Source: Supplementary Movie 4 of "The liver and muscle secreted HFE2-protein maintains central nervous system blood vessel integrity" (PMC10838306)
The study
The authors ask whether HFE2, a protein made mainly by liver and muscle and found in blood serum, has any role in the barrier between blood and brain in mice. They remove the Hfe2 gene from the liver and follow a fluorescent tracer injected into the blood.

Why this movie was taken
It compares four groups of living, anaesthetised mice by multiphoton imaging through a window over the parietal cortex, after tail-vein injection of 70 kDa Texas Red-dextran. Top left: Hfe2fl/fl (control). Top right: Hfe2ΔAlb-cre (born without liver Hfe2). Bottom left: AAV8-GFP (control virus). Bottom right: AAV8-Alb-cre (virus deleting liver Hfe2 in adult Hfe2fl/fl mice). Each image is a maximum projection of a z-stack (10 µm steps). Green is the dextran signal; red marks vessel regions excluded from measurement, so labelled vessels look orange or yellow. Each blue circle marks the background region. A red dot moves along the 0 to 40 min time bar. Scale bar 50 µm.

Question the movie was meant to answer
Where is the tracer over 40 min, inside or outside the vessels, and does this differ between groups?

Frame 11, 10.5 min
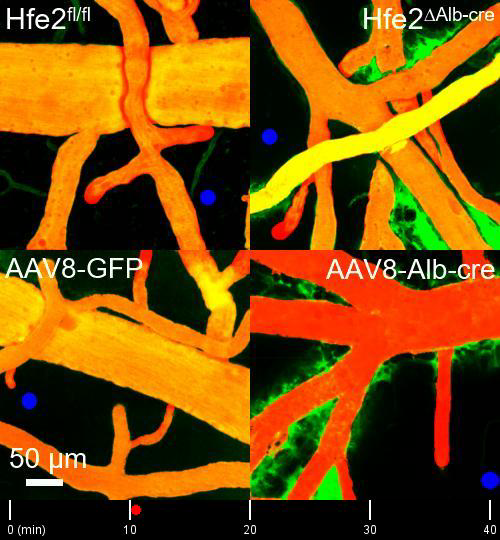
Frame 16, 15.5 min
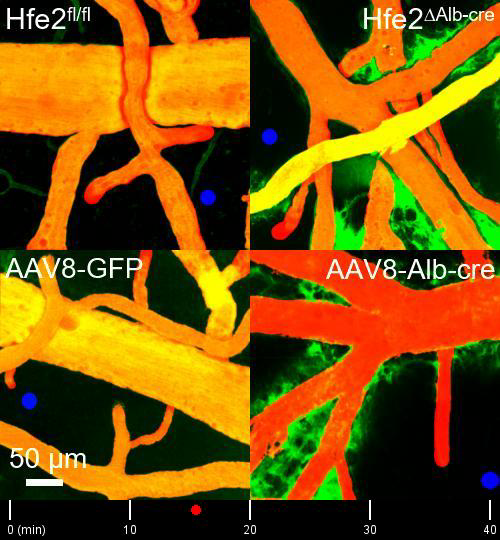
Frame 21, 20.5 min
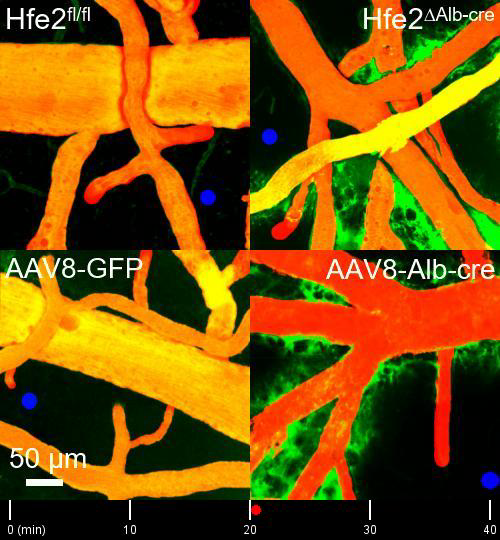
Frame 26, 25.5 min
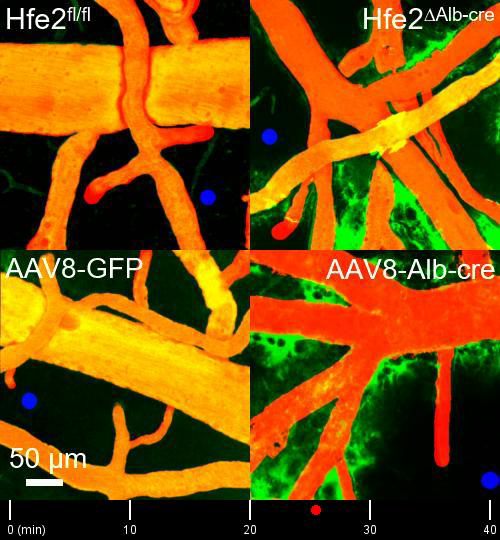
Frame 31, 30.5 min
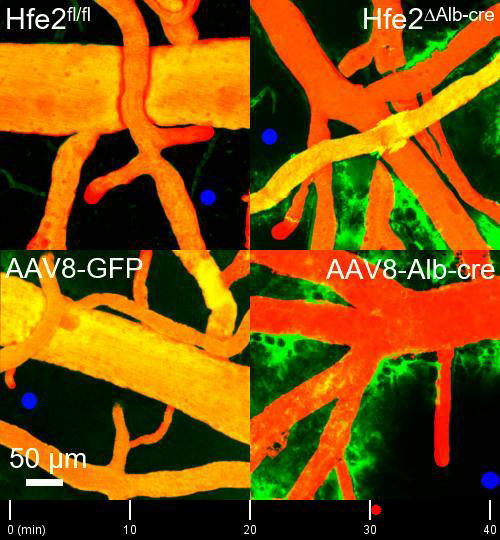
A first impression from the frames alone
The leak may fill leptomeningeal or subpial space rather than brain parenchyma. Frames: dextran fills angular pockets bounded by large surface vessels, flows around rounded voids about 10-15 µm wide, and has a fibrous or lacy texture. Some pockets fill within about two minutes, while other fronts stall. Established knowledge: pial vessels lie outside the complete astrocyte endfoot covering of parenchymal vessels, and leptomeninges contain cells and collagen strands. Inference: the movie may mainly report pial-vessel leakage into a superficial compartment, a different barrier from the capillary bed.

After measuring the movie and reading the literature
Brain dye leak hugs large surface vessels
In mice lacking liver HFE2, dye leaves large vessels at the brain surface and fills patches beside them dotted with dark cell-sized holes, but this flattened movie cannot show whether the dye lies in the membranes covering the brain or in the outermost brain tissue.

What cannot be answered comes first. Whether the dye is outside or inside the brain's astrocyte limit needs the original z-sections and an endfoot or meningeal label. The movie is a flattened projection, and neither the paper's figures nor its other movies supply them.

What is seen: dye hugs the large vessels. In both knockout panels it fills about a third or more of the first 14 µm at frame 16 but only 1-2% at 28-56 µm. Movies 6 and 7 repeat this, giving 4 of 4 leak panels in three movies and 0 of 4 control or rescued panels. Each panel is one field. Some pockets fill in two or three frames while others take longer. Against strict confinement, late frames show 10-20% at 28-56 µm, and 28% in a small far region of one panel.

Dark voids inside the dye are real but fewer than they look. Blob detection found 36 and 34, mostly 8-14 µm. Requiring a closed rim of dye leaves up to 20 in AAV8-Alb-cre, up to 3 in Hfe2ΔAlb-cre, 0-2 in the RGMa panels and none in controls.

A cell-sized void survives projection best if the dye layer is thin. I first took this to show a layer one cell thick. The stricter test weakens that: only AAV8-Alb-cre (closed holes 8-9.5%) points toward 10-20 µm, and an uneven layer of 30 µm comes close. The other three panels do not constrain thickness. Brightness jumps of the top vessel were no reliable depth marker.

So surface-vessel leakage is well supported; a leptomeningeal destination is possible but not favoured over superficial tissue. Triangular perivascular spaces beside pial vessels are known, which suits the pockets. Haze, slow fronts and soma-like voids suit tissue. Pixels near capillaries filled slightly more, not less, though large vessels lie close by.

The paper already reports leakage only from vessels above 24 µm, and a reviewer raised that this is not the capillary barrier; the authors renamed it. Its dura control and discarding of dye above the top vessels do not separate pia from brain beside a vessel. Yet light-sheet and section data show tracer deeper in the brain, so the main conclusion does not hang on this movie. The nearest study, in Huntington's mice, separated subpial from capillary leak by depth.

The remaining value is a caution: the existing z-stacks should be split by depth. Tracer mostly among neuropil below the endfeet would refute the leptomeningeal reading.

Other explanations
1. Superficial parenchyma just below the glia limitans, about 45%. For: voids of soma size, diffuse haze, late spread beyond 28 µm, fits thicker layers. Against: pocket geometry between surface vessels. Overlaps the subpial part of the finding.
2. Dural or surgical leak beside vessels, about 10%. For: acute window; dye above but not beside vessels was discarded. Against: controls had the same surgery; SHG control for dura.
3. Capillary leak filling deep tissue, <10%. Near capillaries (20-60 µm from large vessels) fill at frame 9 was 2.1% and 8.8%, against 0.4% away in both. That goes in the direction of capillaries, so it does not exclude them; nearness to large vessels confounds it.
4. Uptake by perivascular or meningeal macrophages: possible for late bright spots; too slow for pockets filled in 2-3 min (inference).
5. Display artefact: excluded for pockets (4 of 4 against 0 of 4), real for brightness steps.

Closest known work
Nearest: PMC13661524 (opened, passages): Huntington's model mice, depth-resolved two-photon; leak confined to large subpial vessels, capillary bed spared, called blood-CSF barrier. Same: surface large-vessel leak. Differs: other gene, small tracer, depth measured; dye described as entering parenchyma, which also favours the rival here. Left as new: only the pocket-and-void pattern and the question of compartment for HFE2 and RGMa.
PMC11291892 (opened, passages): 70 kDa dextran from CSF marks triangular spaces beside pial vessels; same geometry, no leak.
PMC9259669, PMC10570379: abstracts only, leads.
PMC10838306 (source, opened).

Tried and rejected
My own stronger claim of a layer one cell thick: it rested on hand-picked pockets whose dark area (34-46%) exceeded every flat-layer model value (at most 27%), so unfilled front, not only voids, made it dark; two other regions had 2-3%. The unselected closed-rim test supports it in only 1 of 4 leak panels. Depth tag from the crossing vessel: two pockets fell with it over frames 38-40 (0.70-0.71 against 0.59), but without the last frames one correlation vanished (r=-0.27) and one stayed (r=0.40, null 0.18); the wedge and mid gap never passed their null. First capillary test failed by coding error (22), redone (26); first simulation gave no output (27). Tile dark fraction in a check is >0.10 in nearly all leak tiles (6/7, 15/15, 6/6, 4/4, and 1/1 in AAV8-GFP), so it does not discriminate.

